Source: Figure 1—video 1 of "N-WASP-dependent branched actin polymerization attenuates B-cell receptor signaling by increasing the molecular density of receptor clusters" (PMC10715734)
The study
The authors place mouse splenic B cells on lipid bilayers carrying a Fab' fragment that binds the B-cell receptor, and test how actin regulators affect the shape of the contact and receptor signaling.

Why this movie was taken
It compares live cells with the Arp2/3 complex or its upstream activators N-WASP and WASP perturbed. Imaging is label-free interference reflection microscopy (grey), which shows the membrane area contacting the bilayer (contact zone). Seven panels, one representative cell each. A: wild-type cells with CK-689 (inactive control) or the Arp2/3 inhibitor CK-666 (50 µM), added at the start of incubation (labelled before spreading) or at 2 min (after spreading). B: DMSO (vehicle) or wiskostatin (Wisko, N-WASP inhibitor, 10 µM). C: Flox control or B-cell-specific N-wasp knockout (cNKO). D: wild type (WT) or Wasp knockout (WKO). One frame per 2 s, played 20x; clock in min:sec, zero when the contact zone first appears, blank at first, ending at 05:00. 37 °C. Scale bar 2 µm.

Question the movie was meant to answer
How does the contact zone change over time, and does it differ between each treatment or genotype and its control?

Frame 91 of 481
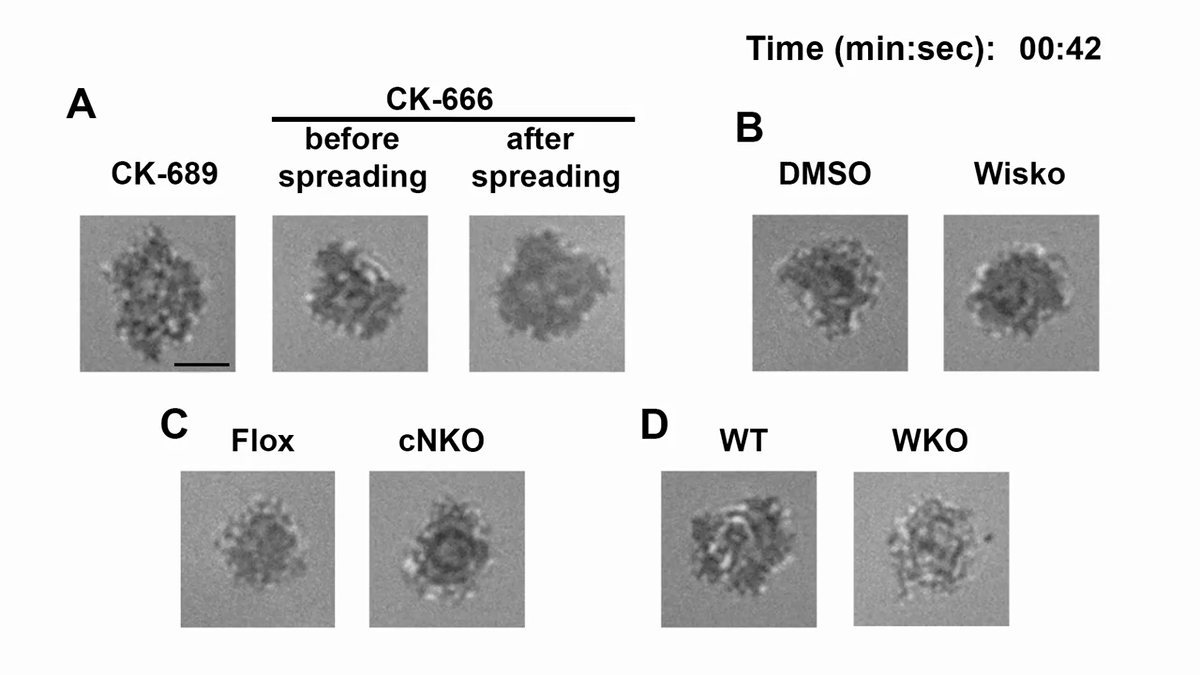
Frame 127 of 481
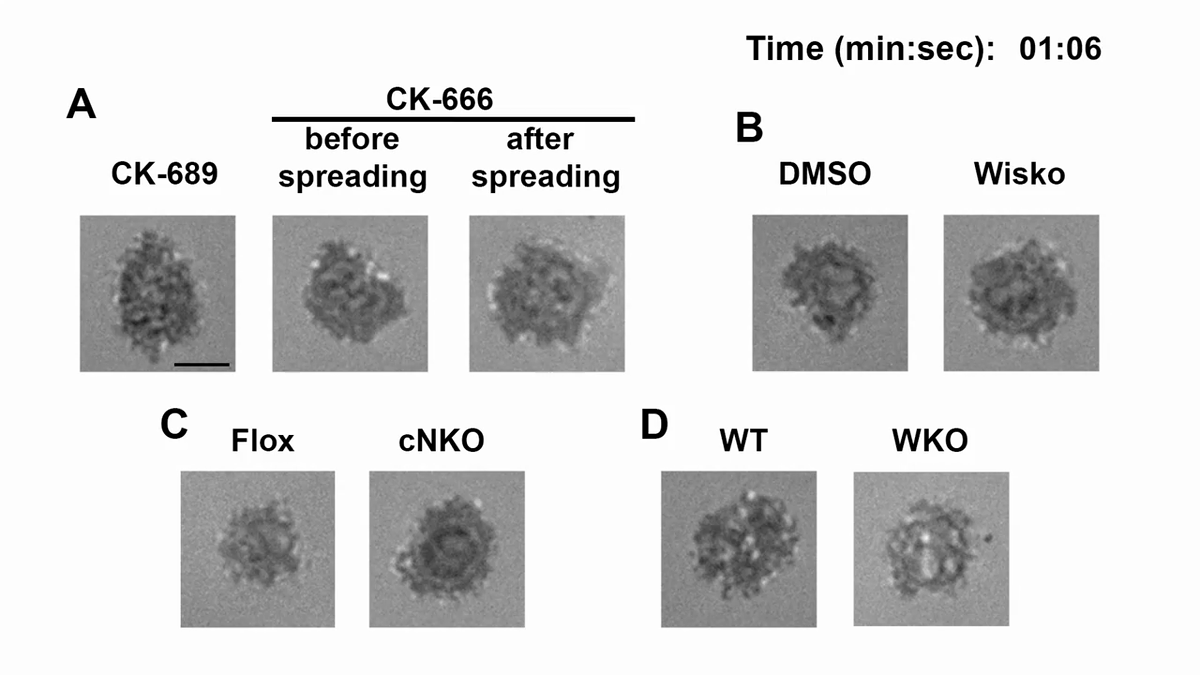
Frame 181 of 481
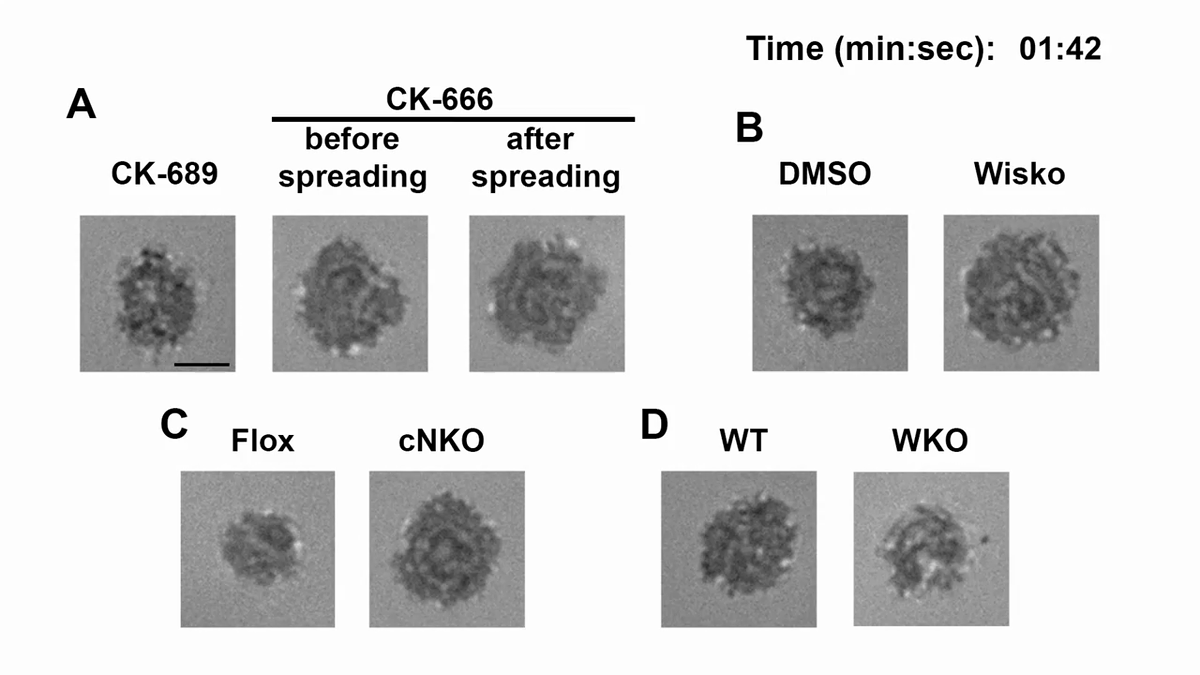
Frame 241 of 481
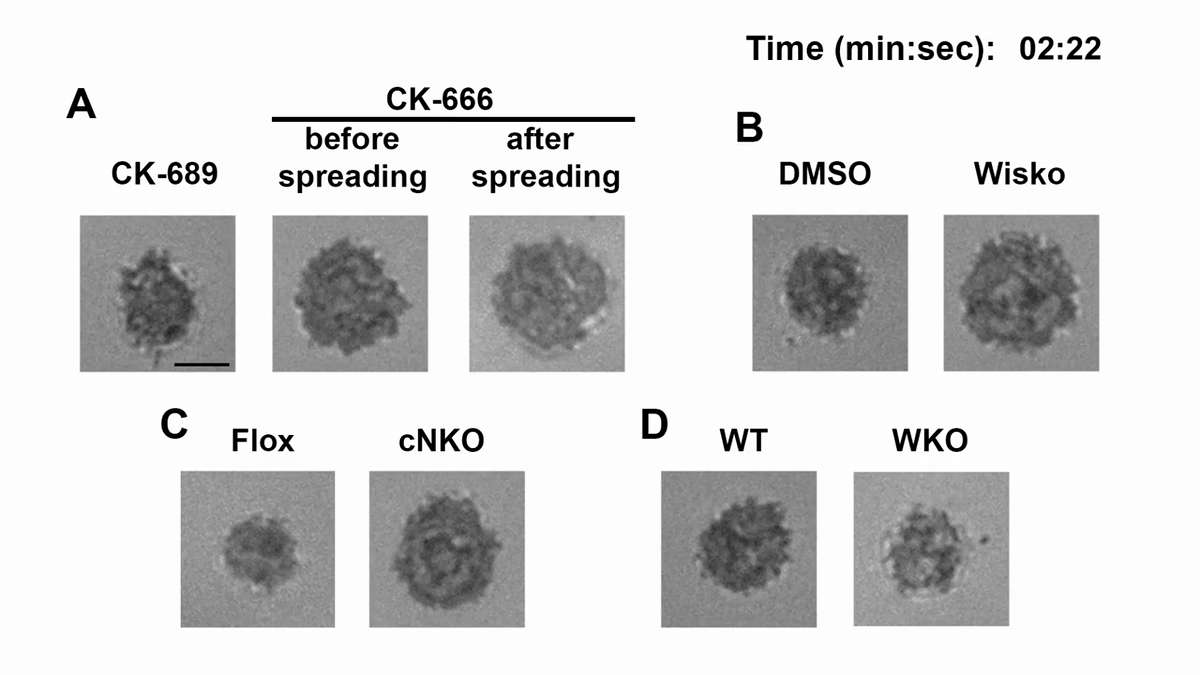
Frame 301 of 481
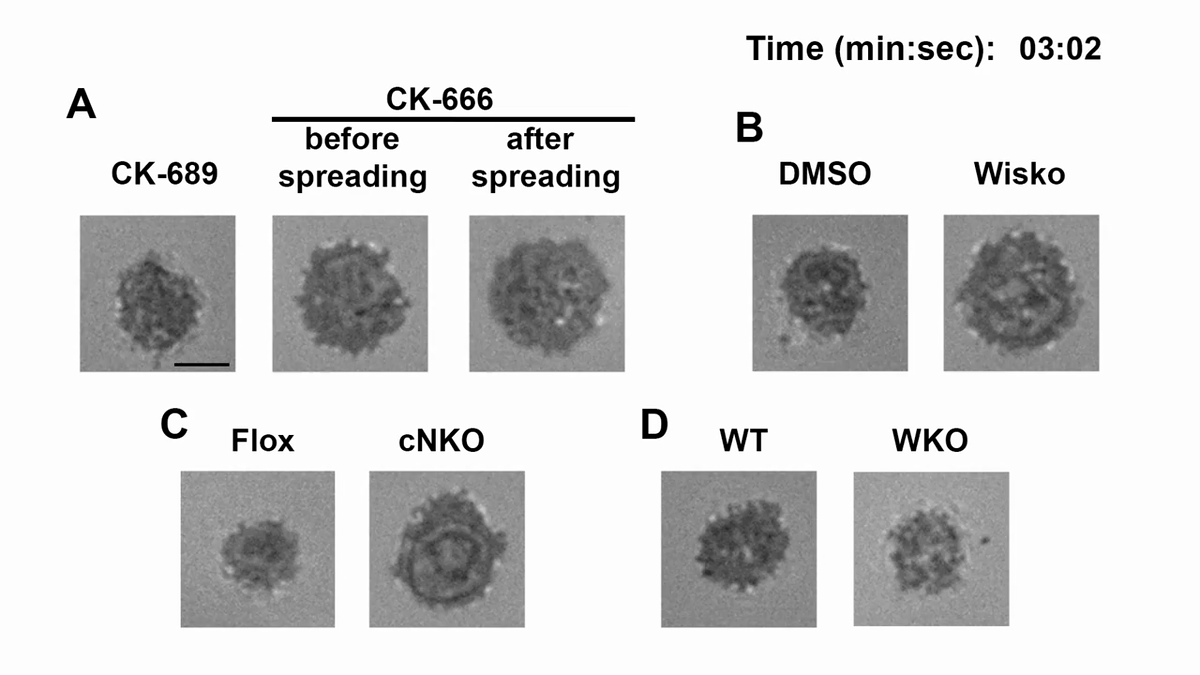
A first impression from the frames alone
N-WASP-null contact builds a bullseye that appears to widen outward, then recentre, instead of closing inward. Seen: a small central bullseye is present by 00:36-01:02, several nested arcs by 01:20-02:06, and by 03:00 a crisp pale ring enclosing much more of the contact. At 02:42-03:02 the ring is off-centre, with the upper lobe outside it, but by 04:22-04:40 it is nearly concentric. The notes call it a static, long-lived ridge; the early history instead suggests a boundary that grows or is replaced farther out. Inference: it may separate a cell-body zone from a flat peripheral band, perhaps where actin arcs accumulate when they cannot contract inward. The sampled frames cannot prove that it is one continuous ring.

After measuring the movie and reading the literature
Ring under one B cell barely widens
In one B cell lacking N-WASP, a pale ring under the cell forms as it flattens in the first minute and then lasts about four minutes while growing only slightly with the footprint; no second such cell shows it, and a normal control cell shows a similar ring briefly.

The cause of this ring could not be tested: there is one live N-WASP-null (cNKO) cell, no replicate, and no channel for its upper membrane, actin or myosin.

B cells landing on an antigen bilayer flatten, spread and, with N-WASP, usually pull the contact back in. The first reader saw a bullseye under the cNKO cell that seemed to widen and recentre, and suggested a boundary where actin arcs gather when they cannot contract.

The ring is real and persistent in that cell: 59 of 60 sampled times beat matched random texture. It is brief in DMSO (12 of 60) and Wisko (7 of 60), 1 of 60 in CK-666-before, and absent in the other five cells, including Flox. So persistence is seen in 1 of 9 cells. The independent cNKO cell in Figure 1F has an irregular pale interior instead, and the fixed cNKO cells printed in Figures 7-9 show no evident ring. It cannot be called a feature of N-WASP loss, nor an ordinary feature of all flat contacts.

The outward story is mostly early spreading. A bright line leaves the landing point at about 15 s, trails the edge and flattens by about one minute. From then the radius grows only from about 1.08 to 1.24 µm, in proportion to the contact (ratio 0.56). The small bullseye and nested arcs lie inside a ring already that large. Recentring is about 0.25 µm and may be a switch between arcs. Only half of the directional tracks beat a conservative scrambled null, so one unbroken ring is not proven.

Clues to cause are indirect. Fab' antigen shows no local dip along the ring, and an injected 10% dip would have been seen. Yet across the whole interior, pale texture weakly matches less Fab', as membrane lift would give. In two other cells pale IRM is anticorrelated with myosin; against actin it is near zero in five cells and weakly positive in the Figure 5 Wisko cell. I lean to a height or thickness fringe formed during spreading and carried with the footprint (about 0.45), with stalled arcs at about 0.25.

The paper does not report the ring in the text searched or figures viewed. The nearest known structure, B-cell actomyosin arcs, flows inward and needs ICAM-1 to be dense and persistent. What remains new is one cell's lasting ring. Many Flox and cNKO cells imaged by IRM together with dorsal membrane, actin and myosin would settle it.

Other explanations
1. Ventral ridge over stalled actin/myosin arcs (first reader), about 0.25. For: persistence only in the cNKO cell (59/60 versus 0/60 in Flox); cNKO cells do form NMII rings in a minority (Fig 5F). Against: in 2 of 2 cells with both channels (DMSO, Wisko), pale IRM and myosin are anticorrelated (-0.03 to -0.43, 18 of 18 samples), and pale IRM versus LifeAct in the 5 Fig 2 cells is near zero (-0.16 to 0.12). In Fig 5 Wisko, IRM versus actin is weakly positive (0.02 to 0.24), which favours this rival a little. None of these cells is cNKO or shows a persistent ring, so the test is indirect.
2. Several transient arcs joined by eye, about 0.15. For: half of angular tracks fail; texture correlation falls to 0.54 at 10 s and 0.30-0.33 at 40 s. Against: same radius detected at 59 of 60 times.
3. Nucleus, organelle or defocus optics, about 0.12. For: one landing fringe in this cell lies at 29 px. Against: the line starts near 18 px and expands. No focus data.
4. Video artefact or drift, below 0.03: the ring is in two separately composed movies and the contact centroid is steady.

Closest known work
PMC10715734 (opened), the source: failed contraction and fewer actin/NMII rings in cNKO; no IRM ring.
PMC9142150 (passages opened), nearest: concentric contractile actomyosin arcs in B cells, inward-flowing, dense and persistent with ICAM-1, sparse and transient on anti-IgM alone. Same geometry; differs in direction, ligand and imaging.
PMC3818172 (passages opened): N-WASP knockout B cells spread larger and contract later, by IRM area; no internal ring in passages read.
PMC9047714 (passages opened): NMIIA ring during B-cell contraction.
PMC4361759 (abstract only): lymphocyte membrane undulations by IRM/RICM.
Left as new: only the persistence and slow outward creep of an IRM ring, in one cell.

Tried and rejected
Closed-contour score: did not beat its row-shuffled null, so detection rests on the circle counts. Ratio in all cells from the windowed tracker: partly built in. Inferno inversion of Fab' colours: poor match (rms 45-80), replaced by R+G. Landing fringes as the ring's origin: only cNKO coincided in radius. My earlier claim that the ring is an ordinary feature of flattened contacts: withdrawn, because counts are 59, 12, 7, 1 and five zeros of 60. Three searches for lamella-thickness rings, nucleus geometry and B-cell IRM topography found no direct precedent.

